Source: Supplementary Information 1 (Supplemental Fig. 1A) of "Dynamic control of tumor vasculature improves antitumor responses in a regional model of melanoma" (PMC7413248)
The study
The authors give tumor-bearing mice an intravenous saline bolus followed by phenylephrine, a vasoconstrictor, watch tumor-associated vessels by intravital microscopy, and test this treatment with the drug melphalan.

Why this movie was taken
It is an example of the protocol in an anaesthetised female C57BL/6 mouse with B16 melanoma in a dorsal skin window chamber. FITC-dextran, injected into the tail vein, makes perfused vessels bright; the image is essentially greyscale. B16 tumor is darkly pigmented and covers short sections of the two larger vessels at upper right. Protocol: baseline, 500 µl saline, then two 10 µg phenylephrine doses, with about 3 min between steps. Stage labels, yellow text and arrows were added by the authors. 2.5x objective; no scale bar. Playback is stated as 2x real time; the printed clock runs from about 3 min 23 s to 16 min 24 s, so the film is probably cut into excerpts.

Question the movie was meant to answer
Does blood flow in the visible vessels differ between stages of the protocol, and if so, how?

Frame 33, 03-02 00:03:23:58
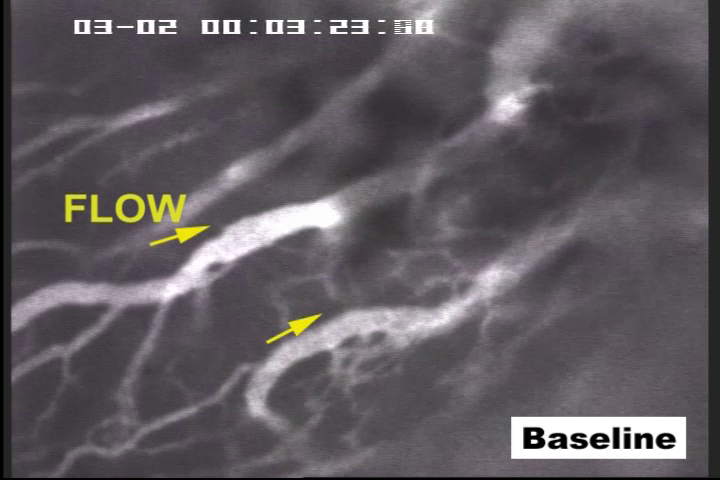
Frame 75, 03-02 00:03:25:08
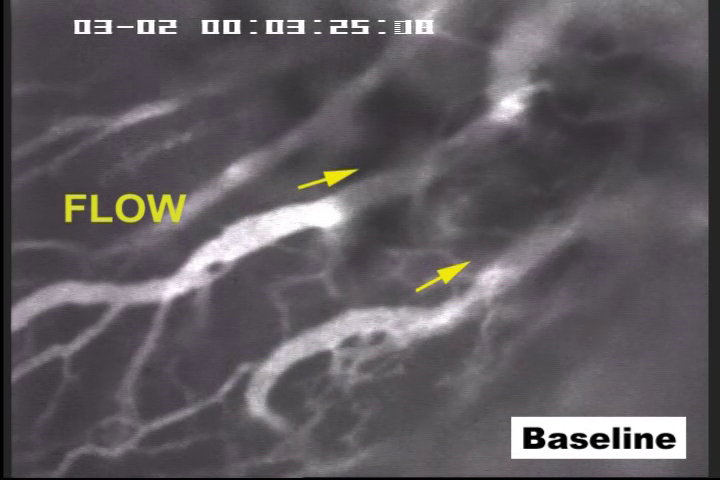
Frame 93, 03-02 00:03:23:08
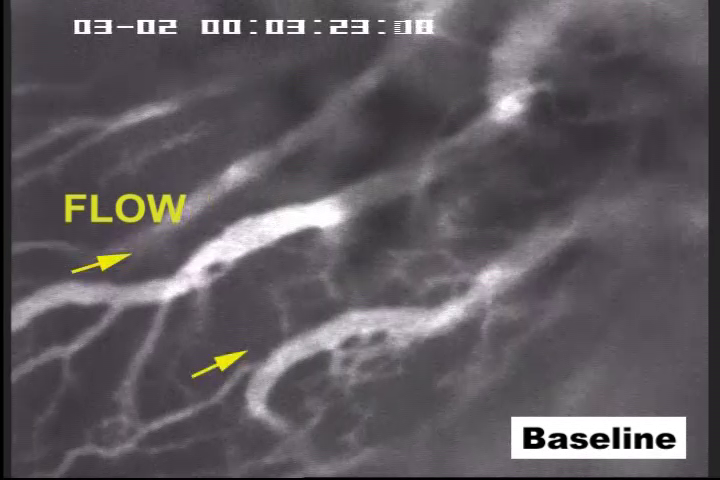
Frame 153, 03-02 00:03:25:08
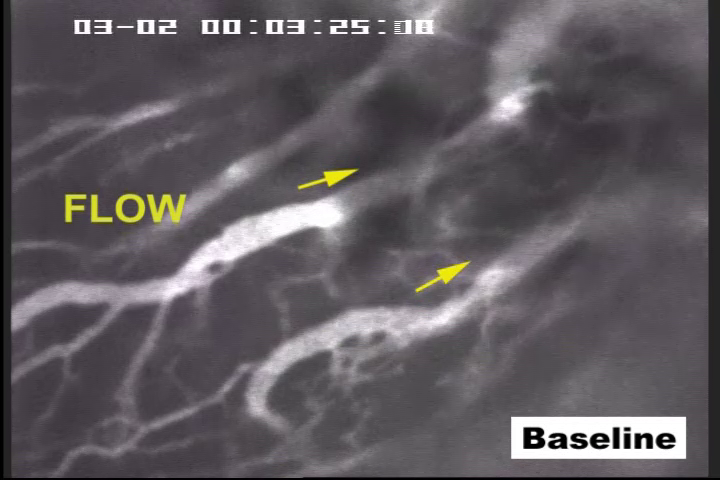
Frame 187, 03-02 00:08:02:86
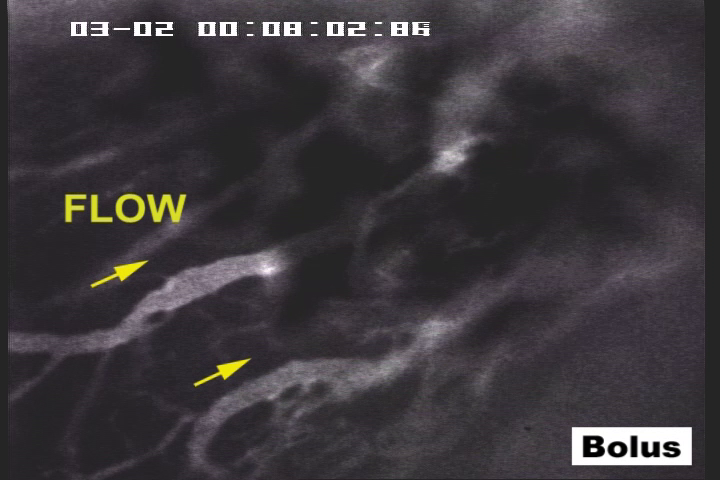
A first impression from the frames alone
Blood seems to enter the pigmented region from both sides, with no visible outlet. Seen: at baseline and after saline, the notes record grain at the bright spot moving toward the tumor, while the upper vessel approaches the same region from the opposite side. A thin curved vessel reaches the spot, and the upper vessel's dim course cannot be followed beyond it. Inference: the upper vessel may not simply cross beneath the tumor. Two streams could converge and drain through a deep or pigment-masked vessel, and the pressure there could later drive the reversal. Known: melanin absorbs the excitation light, so a masked outlet is plausible. The spot's direction in the two phenylephrine excerpts was not established, and it would separate these ideas.

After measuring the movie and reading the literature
Two blood streams face each other across pigment
In one mouse, before vasoconstrictor treatment, blood heads toward the same dark, pigment-covered stretch of tumor from two opposite sides; whether the two streams join there and drain through a side or deeper vessel could not be seen.

What this movie cannot show comes first: whether two streams actually meet under the pigment, and where the blood leaves. No flow could be measured in the dim stretch between them, and imaging beneath the pigment is not possible from this file.

What it does show is inward flow on the far side. The upper vessel carries blood rightward into the pigment. At the bright spot beyond it, grain moves down-left, toward the pigment, in 2 of 2 stages before phenylephrine. Each of four half-excerpts, searched freely, picked a down-left vector, and when a vector chosen in one half was tested in another, 8 of 12 tests beat all 50 tissue patches. Three more ranked 48 or 49 of 50 and one failed; the second half of the saline excerpt is the weak one. In a wider scan only 2 of 4 excerpts exceeded the tissue maximum, although all four gave nearly the same direction and speed. The method recovers the labelled forward and reversed flow of the two large vessels.

The first reader's 'no visible outlet' is too strong. A dim band of similar width links upper vessel and spot, and a thin curved vessel joins it midway. A confluence is the best reading: the upper stream sped up after saline while the spot stream did not, and the CT26 movie shows two limbs entering a visible junction with weaker evidence of outflow through a third vessel, in 2 of 2 excerpts. Close behind is a shallow vessel that merely crosses the trunk and becomes the curved vessel; the unbroken thin line from the spot favours it. Aliasing and drift are unlikely but not nil.

After phenylephrine the inward stream is not detected in either stage. Recovery tests disfavour inward flow at the earlier pace with near-full contrast, but in stasis a half-strength signal would be missed, and outward, stopped or decorrelated flow cannot be separated. Pressure as the driver of reversal is untested.

The source describes only the two arrowed vessels and pigment covering parts of them. Converging flow is ordinary in veins (established knowledge), and direction is an accepted readout in window-chamber melanoma. What remains new is the direction at one spot in one mouse: a caution that two arrows do not describe the circuit. Angiographic OCT, already used in such chambers, could test the outlet.

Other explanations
1) Separate overlying vessel (about 0.35): the spot is a shallow vessel that continues as the thin curved vessel and only crosses the trunk. For: a thin line runs unbroken from spot to curved vessel in the saline mean; weak down-left grain along it (z 1.8-2.8 at lag 1, absent at lag 2; stasis also 1.0-1.4); different response to saline. Against: the wide band also reaches the spot. In this case the trunk may pass on unseen and nothing converges.
2) Aliasing of fast outward flow (about 0.06). Against: saline shifts roughly double with lag and blood grain is not periodic. Baseline doubling is less exact.
3) Drift, focus or codec noise (about 0.04). Against: sub-pixel drift after the opening saline frames, which were dropped, and 8 of 12 cross-validated tests above all tissue patches. For: the second saline half is weak; 3% of baseline spot pixels saturate, none after saline.
4) Pressure at the meeting point drives the reversal: untested.

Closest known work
Nearest: PMC7413248 (opened), the source: same movie, direction given only for the two labelled vessels. Nearest outside it: PMC8426228 (opened passages): first-pass imaging of melanoma xenografts in window chambers, where flow directions and velocities can be read to identify functional shunts; no opposed pair across pigment and no phenylephrine in the passages read. PMC6048163 (opened passages): flow direction and velocity in mouse ear dermis; method analogue. PMC7409296 (opened passages): speckle-variance OCT of window-chamber melanoma vessels, i.e. the kind of test needed; flow direction not treated. Left as new: only the measured inward direction at this one spot and its non-detection after phenylephrine. Searches showed no matching configuration in titles and openings.

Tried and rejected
Cross-correlation after removing only the mean peaked near zero at the spot from static residue; replaced by temporal high-pass and forward-minus-backward scores. Small-patch best-velocity search failed: tissue null up to 0.65 and small spot patches disagreed. No reliable direction in the dim band, curved vessel, hook or broad vessel. A first map of the other movies returned no picture and was rerun. The lower vessel's scan in the reverse excerpts (285 degrees) does not follow its axis and was not used; two saline upper-vessel scans gave off-axis angles (300, 330 degrees) at the 9 px speed limit.

